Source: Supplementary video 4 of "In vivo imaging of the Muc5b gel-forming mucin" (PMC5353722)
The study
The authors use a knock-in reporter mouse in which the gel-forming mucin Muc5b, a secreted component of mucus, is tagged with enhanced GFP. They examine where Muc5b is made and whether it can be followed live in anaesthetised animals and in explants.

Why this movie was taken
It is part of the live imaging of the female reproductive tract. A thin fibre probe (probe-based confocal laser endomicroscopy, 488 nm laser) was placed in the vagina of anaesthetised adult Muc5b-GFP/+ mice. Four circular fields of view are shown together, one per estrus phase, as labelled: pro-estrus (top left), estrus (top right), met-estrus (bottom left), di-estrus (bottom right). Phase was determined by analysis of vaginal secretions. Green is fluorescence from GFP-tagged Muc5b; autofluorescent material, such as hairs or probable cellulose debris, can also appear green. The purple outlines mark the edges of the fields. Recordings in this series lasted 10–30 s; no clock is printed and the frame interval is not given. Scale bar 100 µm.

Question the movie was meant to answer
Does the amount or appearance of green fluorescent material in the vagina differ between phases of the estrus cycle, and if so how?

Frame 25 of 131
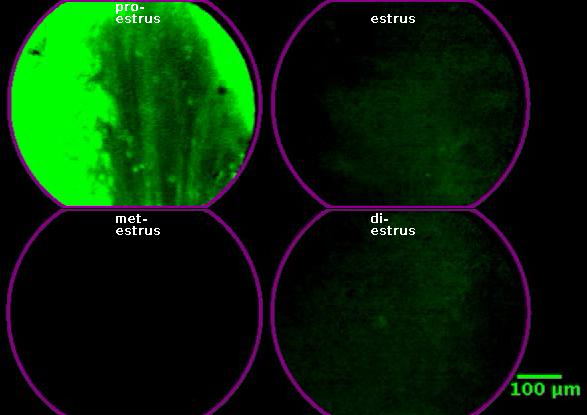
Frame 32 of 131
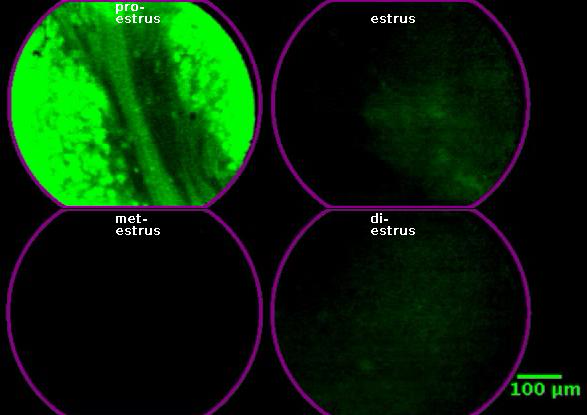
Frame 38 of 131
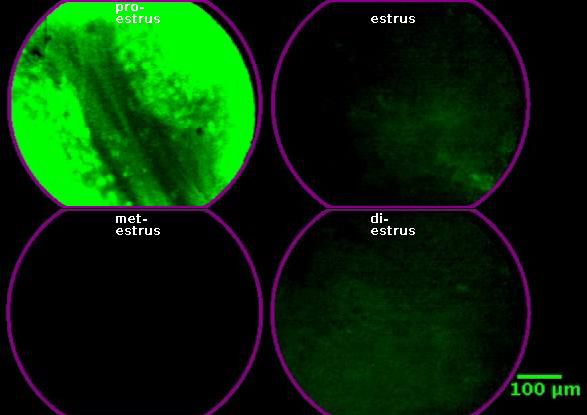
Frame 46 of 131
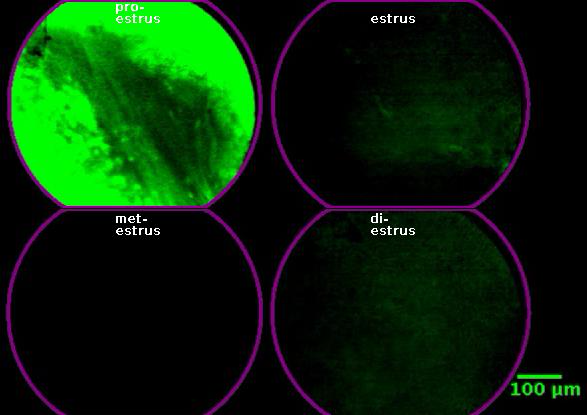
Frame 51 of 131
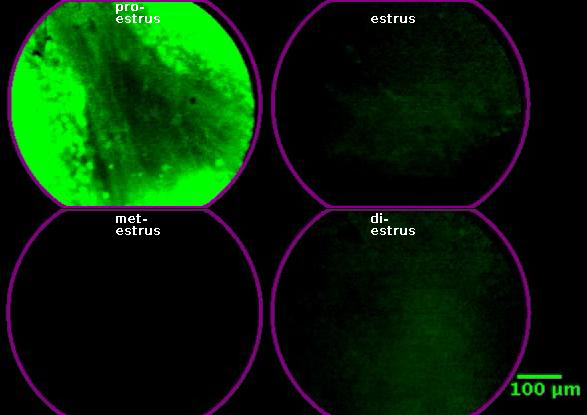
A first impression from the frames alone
Dense Muc5b masses are built of cell-sized lobules and some ring-like bodies, possibly mucified epithelial cells rather than plain gel. Frames show saturating masses resolving into round units, roughly 15-25 µm, separated by dark gaps (frames 27-49). Some are ring-like with a darker centre (frames 27, 49), and a honeycomb patch appears at frames 83-94. Established knowledge: in rodents the superficial vaginal layer becomes mucous (mucified) around pro-estrus and is then shed. Inference: part of the signal could be Muc5b inside or around local mucous cells, so the vagina itself could be a source. My notes favoured drainage from the cervix and did not weigh this. Gel moulded around unlabelled shed cells, or clumped gel, could look similar.

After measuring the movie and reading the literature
Cell-sized round bodies in pro-estrus vaginal mucus
Where the overexposed green mucus thins out in the one pro-estrus mouse vagina recording shown, it contains moving round bodies about the size of cells, but the movie cannot tell whether they are mucus-filled cells or clumps of gel.

First, what could not be tested. Whether the round bodies are cells, and whether they come from vagina or cervix, needs a nuclear or membrane label, unsaturated images, Muc5b mRNA in the vaginal wall and a blocked cervix. None exists here, so none of the 308 round detections is identified as a cell. Only one pro-estrus recording was released.

What is seen: where the bright Muc5b masses thin out, discrete round bodies are plain in frames 27-31, 46-50 and 64-79, and a honeycomb patch appears around frames 83-101. Of 1055 bright peaks in 21 frames, 308 pass a roundness test, with a median width of 16 um, mostly 12-22 um. They behave as physical objects: 49% are found again in the next frame against 14% for random positions (71 pairs), and 38% against 13% when the scene shifts, although that null was searched more coarsely than the data.

Several measurements went against the cell reading. Scrambled texture and thread-like tracheal gel gave similar widths and similar or higher densities of round detections; the estrus panel gave almost the same density, so the units are not special to pro-estrus. Dark round objects outnumber bright ones in the honeycomb frames 86-94, 49 to 25. The single ring candidate, frames 46-50, has surroundings as bright as its rim in three of five frames and may be a hole in bright material. Saturation covers 20-42% of the field early and up to 84% later, so 'built of lobules' cannot be judged.

Some evidence leans the other way. The reporter cervix shows sheets of similar-sized spots, and the wild-type vagina shows none, though that animal was pregnant. The paper's sections show Muc5b-positive dots on epithelium facing the vaginal lumen and a granular positive strip in the fornix.

I put mucous cells of the lower tract at about 45% and clumped or moulded gel at about 43%: effectively undecided. A specifically vaginal-wall origin is less likely still, about 18%.

The source paper does not describe this texture; it reports thick mucus and goblet cells in cervical sections, and proposes the mouse for vaginal goblet-cell studies. The wider idea is known: a 2020 review by the same group cites likely mucus cells in mouse vagina and says the reporter showed Muc5b production there; progesterone-driven vaginal mucin staining is established. What remains new is a live glimpse of unidentified cell-sized bodies in one recording.

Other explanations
1. Clumped or folded gel, or gel moulded around unlabelled shed cells or leukocytes: about 43%. For: authors describe thick mucus sticking to the probe; trachea gel gives comparable round detections; dark objects outnumber bright in frames 86-94, as gel around voids would. Against: compact isolated bodies in frames 64-79.
2. Autofluorescent debris or cornified cells: about 8%. For: dim dots in wild-type cervix (50 round detections) and met-estrus. Against: far brighter here; 0 in the wild-type vagina, though that is a pregnancy control, not pro-estrus.
3. Noise, fixed fibre pattern or clipping alone: about 4%. Against: persistence under motion. Clipping can still sharpen edges, ring and honeycomb.
Cervical v vaginal source: not separable; the probe is blind and moving, and the paper uses both names for these recordings.

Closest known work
Nearest: PMC7663572 (opened), 2020 review by the same group. It says PAS-positive granules in mouse vaginal epithelium suggest mucus cells in the vagina, that only Muc5b has been found among gel-forming mucins in the mouse genital tract, with a pro-estrus peak, and that the GFP reporter was used to observe Muc5b production directly in the vagina. Same: the vagina as a source. Left as new: only the live view of cell-sized bodies, unidentified, in one recording.
PMC4951225 (opened): progesterone through the epithelial receptor raises Alcian blue staining in mouse cervical and vaginal epithelium. Same: mucified vaginal epithelium. Differs: no Muc5b, no live imaging.
PMC5371386 (opened): same reporter and method; spots in conjunctiva read as goblet cells or clusters; names the vagina as a further tissue. Differs: organ.
PMC9040740 (opened): keyword search returned no passages; known here only from its abstract.

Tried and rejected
- First blob count of 702 peaks: no roundness test, not used.
- Density and diameter as evidence for cells: rejected; scrambled texture, trachea gel and the estrus panel match or exceed them.
- Pro-estrus specificity: rejected; estrus 1.54 v pro-estrus 1.64 per 10^4 um2.
- Bright/dark polarity: favours bright overall, reversed in frames 86-94.
- Automated ring count: unreliable. The first ring tracker jumped between positions and was replaced.
- Persistence null is coarser than the real search (2 v 1 px steps) and unclustered; a matched null was not run, no calls left.
- Searches gave no direct report of Muc5b in mucified vaginal cells; open papers only, so older histology is under-represented.

